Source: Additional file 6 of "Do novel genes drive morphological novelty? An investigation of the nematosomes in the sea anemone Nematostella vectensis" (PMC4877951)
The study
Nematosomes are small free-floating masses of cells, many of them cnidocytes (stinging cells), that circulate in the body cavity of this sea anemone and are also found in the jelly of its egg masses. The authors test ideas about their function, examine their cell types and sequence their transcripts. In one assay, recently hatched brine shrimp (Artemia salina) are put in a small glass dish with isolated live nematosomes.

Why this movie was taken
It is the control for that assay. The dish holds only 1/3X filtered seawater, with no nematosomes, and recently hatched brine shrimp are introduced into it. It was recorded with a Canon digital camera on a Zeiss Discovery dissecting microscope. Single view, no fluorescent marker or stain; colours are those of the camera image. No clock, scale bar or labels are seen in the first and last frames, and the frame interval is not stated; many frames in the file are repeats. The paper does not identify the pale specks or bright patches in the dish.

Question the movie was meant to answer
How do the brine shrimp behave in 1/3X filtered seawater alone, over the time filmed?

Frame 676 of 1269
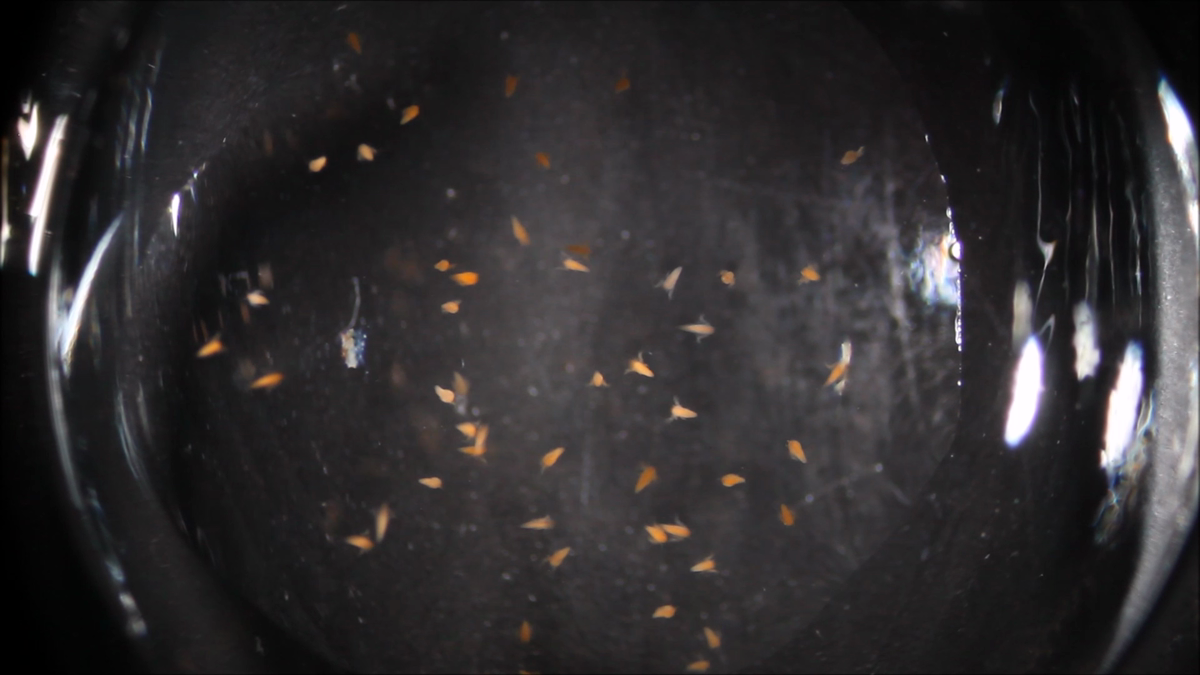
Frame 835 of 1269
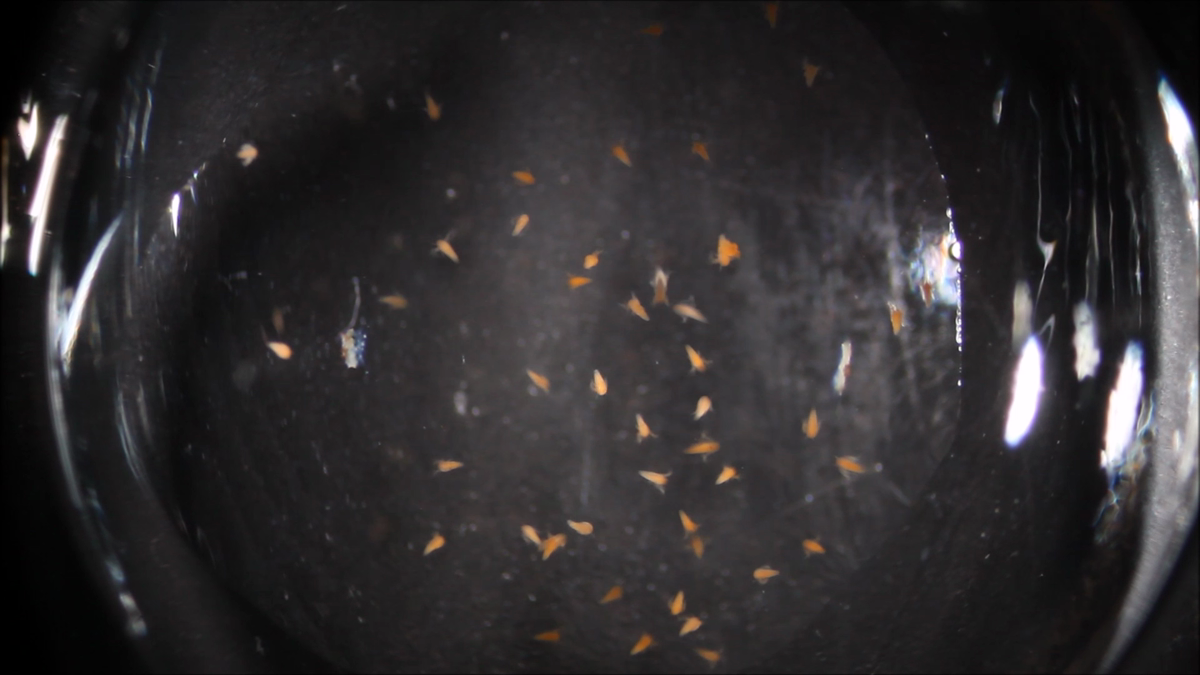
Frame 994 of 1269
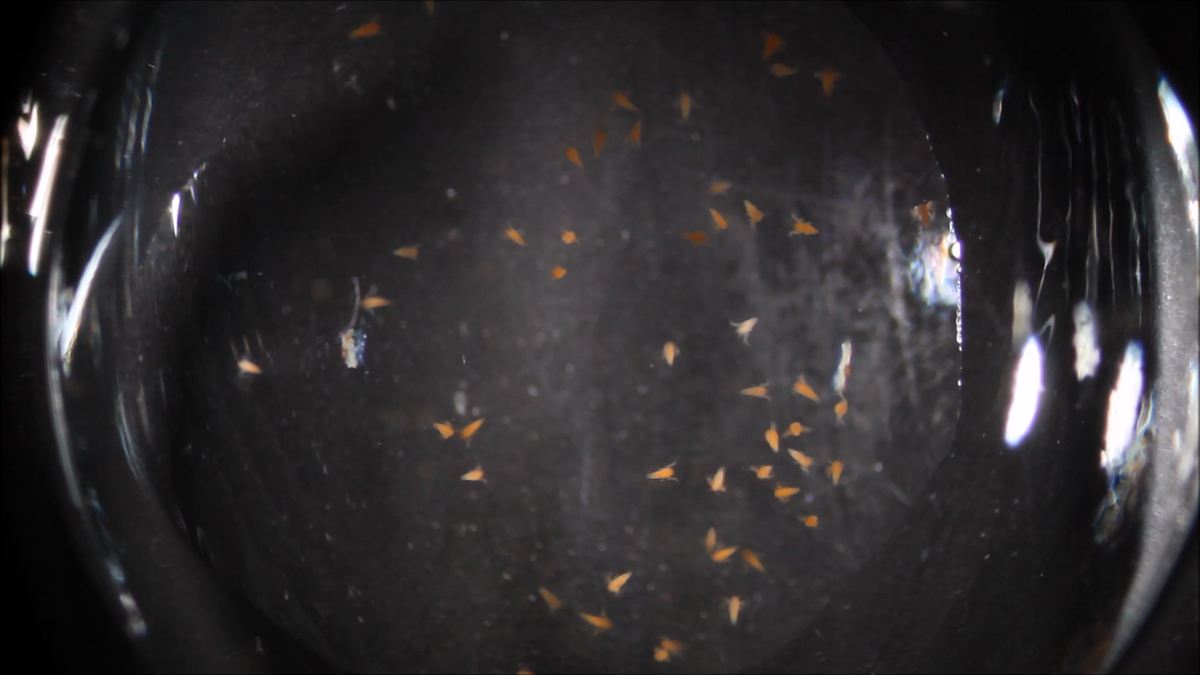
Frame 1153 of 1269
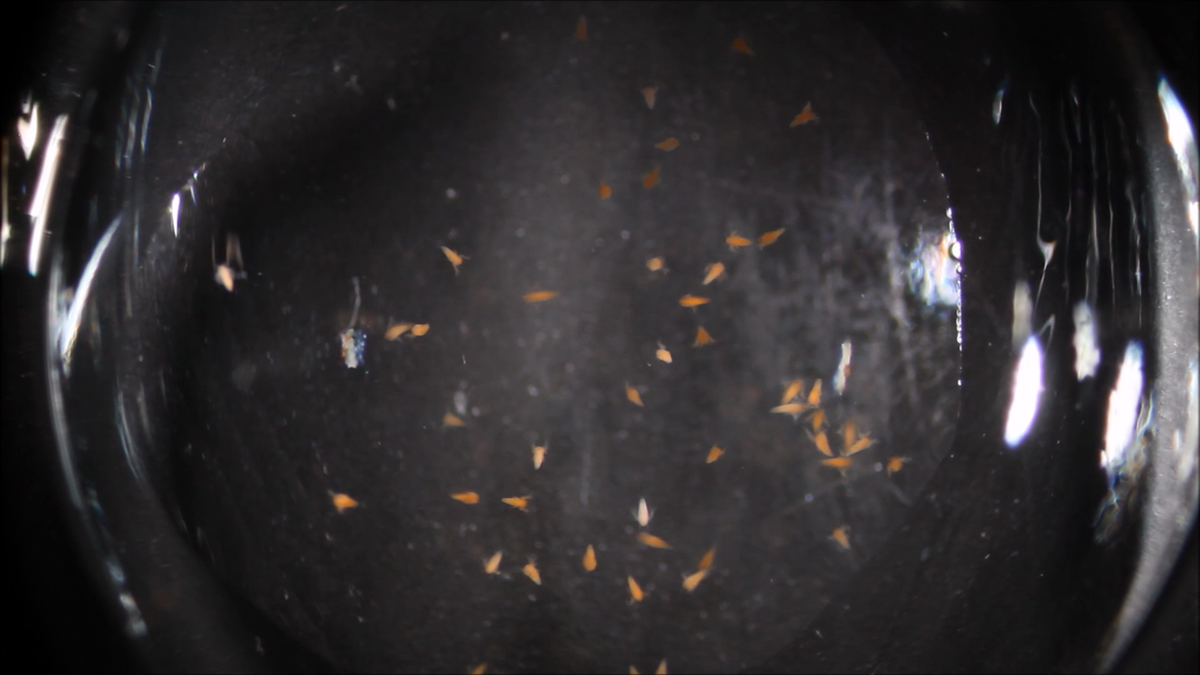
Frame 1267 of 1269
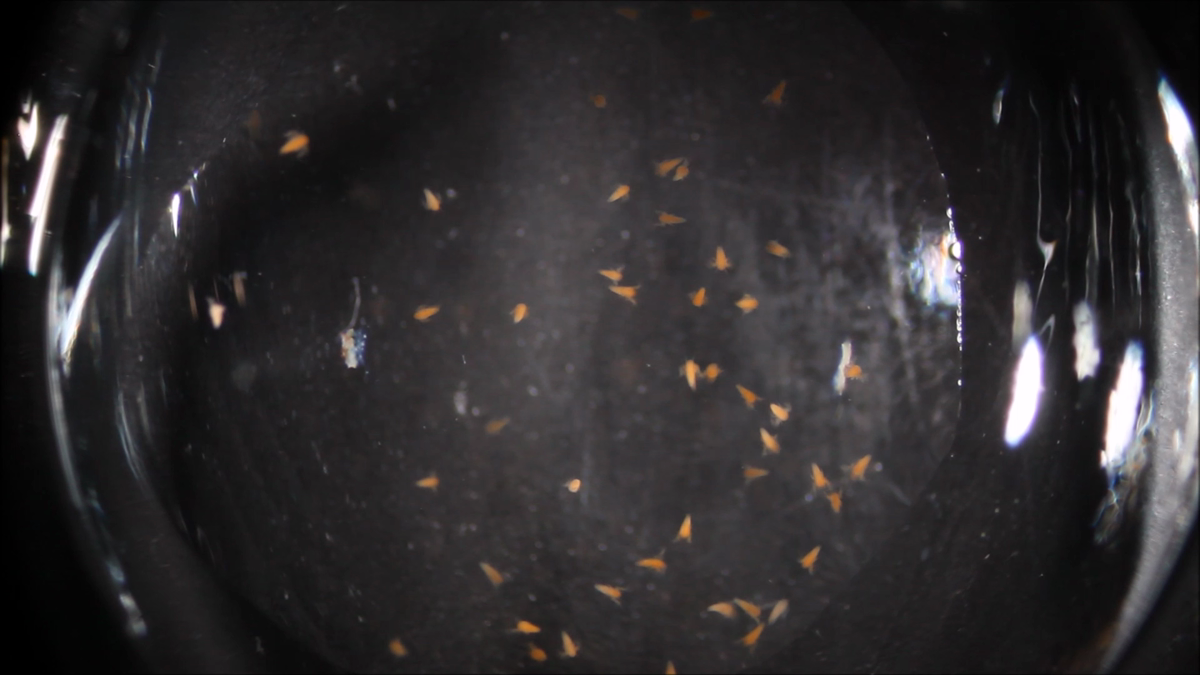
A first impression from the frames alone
After a long even phase, the nauplii abandon the release side and do not refill it. The notes count about 23 of 44 animals in the release-side half at frames 358 and 517, 20 at frame 676, 9 at frame 835, and 9 to 10 afterwards. Pace is unchanged, and no shared rotation or common heading was found. Simple spreading should even the halves out, not empty one after it had been evenly filled. The delay suggests a change in turning rules, such as a directional light response that appears or recovers only after transfer into dilute seawater. A slow current, or a thermal or residual salinity gradient, could also do it. The background does not mention such a shift, and it would bias encounter rates in the companion assay.

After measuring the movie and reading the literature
Brine shrimp leave one side of the dish
In one control dish, newly hatched brine shrimp that were in the left and middle parts swam actively to the right for about 200 frames, leaving about three quarters of the roughly 44 animals on the right until the film ended; why they did so is unknown.

What cannot be tested comes first. This is one event in one dish, with no second seawater-only movie, and no control of lamp, salt or temperature. The cause is open.

The redistribution itself is real. About 44 animals remain in view, while those left of the mid-line fall from about 25 at frames 650-700 to about 11 at 850-900, and stay near 10-12. Dividing line, blob size and reflections do not matter. The preceding phase was less even than described, with a surplus near the release side.

Tracking places net movement between frames 650 and 870: 45 of 67 moving tracks went right. Searching all windows and both axes, with fragments chained into putative animals, gives p near 0.0015. Simulated independent walkers rarely match the fall.

The movement was not shared by the whole dish. Of movers starting on the far left, 18 of 20 went right; in the centre, 16 of 25; on the right, 11 of 22. It came in two bursts with a pause between them. The first came almost wholly from the left, as a group returning from the wall would; the second included central animals, 18 of 24. Wall return is therefore a strong partial rival.

Were they carried? Nauplii swim along their body axis, so a current should make them slip sideways. The estimated current is -0.05+-0.04 pixels per frame against a drift of 0.44; adding 0.45 artificially raised the estimate to 0.40. A smaller local current on the left, +0.17, is not excluded and could supply about a third of the drift there. A weaker test using speeds did not settle the matter. Most of the movement was swimming.

The reader proposed a change in turning rules. That is not established. No steering to the right was found. Leftward swimmers did turn more during the pulse, but they tended to before it, and the change has an interval spanning zero.

The empty side needs no continuing avoidance. Net drift stops after 870. From measured spreading, mixing would take about 850 frames, more than remained (inference).

Nauplii are known to relocate briefly to light and then relax (PMC9501151), but here no light change was visible. The source passages read say only that seawater alone did no harm, which this does not contradict; Fig. 3 does not show the control. The ordinary reading is a chance-sensitive or light-related shift of familiar swimmers, modest in interest. The practical point is that local shrimp density can change in an untreated dish.

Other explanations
Return of a group from the left wall: the strongest rival, about 30% as the main cause of burst one and part of burst two. For: burst one is nearly all from x<480 (14 right, 4 left; others 11 to 10). Against as the sole cause: fragments never seen at x<350 still went 37 right, 21 left (z 3.2), and burst two included the centre (18 to 6); but fragment histories are incomplete, so earlier wall visits are not excluded. Simple spreading or chance: spreading predicts about half on the left, not a quarter; simulated independent walkers (tau 20-80 frames) fell by 14 in 200 frames in <=0.13% of runs, and the scan gives p about 0.0015; about 8%. Uneven individuals could widen this null. Water current: wrong size overall, with a local contribution on the left not excluded; about 5% as main cause. The right-left speed test did not exclude flow (3.7+-1.7 observed, 6.1+-1.3 and 6.7+-1.3 with synthetic flow). Change in phototaxis or turning after dilution: untested, about 10%. Unrecorded operator action, heat or residual salt gradient: untested. Camera shift, lost counts, reflections: excluded.

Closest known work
Nearest: PMC9501151, passages opened. Artemia franciscana nauplii migrate to a lit zone on light onset for about 1 min, then return to earlier behaviour. Same: brief directed relocation of nauplii that fades. Differs: known light trigger, full seawater, another species, and distribution returns. PMC8003060, passages opened: occupancy of light and dark halves depends on arena size in A. franciscana; cites sign switching with light intensity. Same: uneven occupancy in small arenas. Differs: imposed light-dark halves, minutes long. PMC11688616, listing only: chemically induced phototactic reversal in an ostracod; a lead only. Left as new: a delayed relocation with no visible light change, in one dish, cause unknown.

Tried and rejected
Dish-wide drift, my earlier wording: withdrawn, since animals starting at x>=640 went 11 right and 11 left. Longer rightward runs as the mechanism: withdrawn, since the change from before the pulse includes zero and the leftward-minus-rightward difference was already 0.12-0.13. Steering toward +x: none. Right-left speed as a flow test: too weak on a synthetic-flow control, replaced by body-axis slip. Drifting specks as tracers: none usable; static ones may lie on the glass. Illumination or camera glitch: none. The disc random-walk simulation is support only; its shape and speeds are idealised.

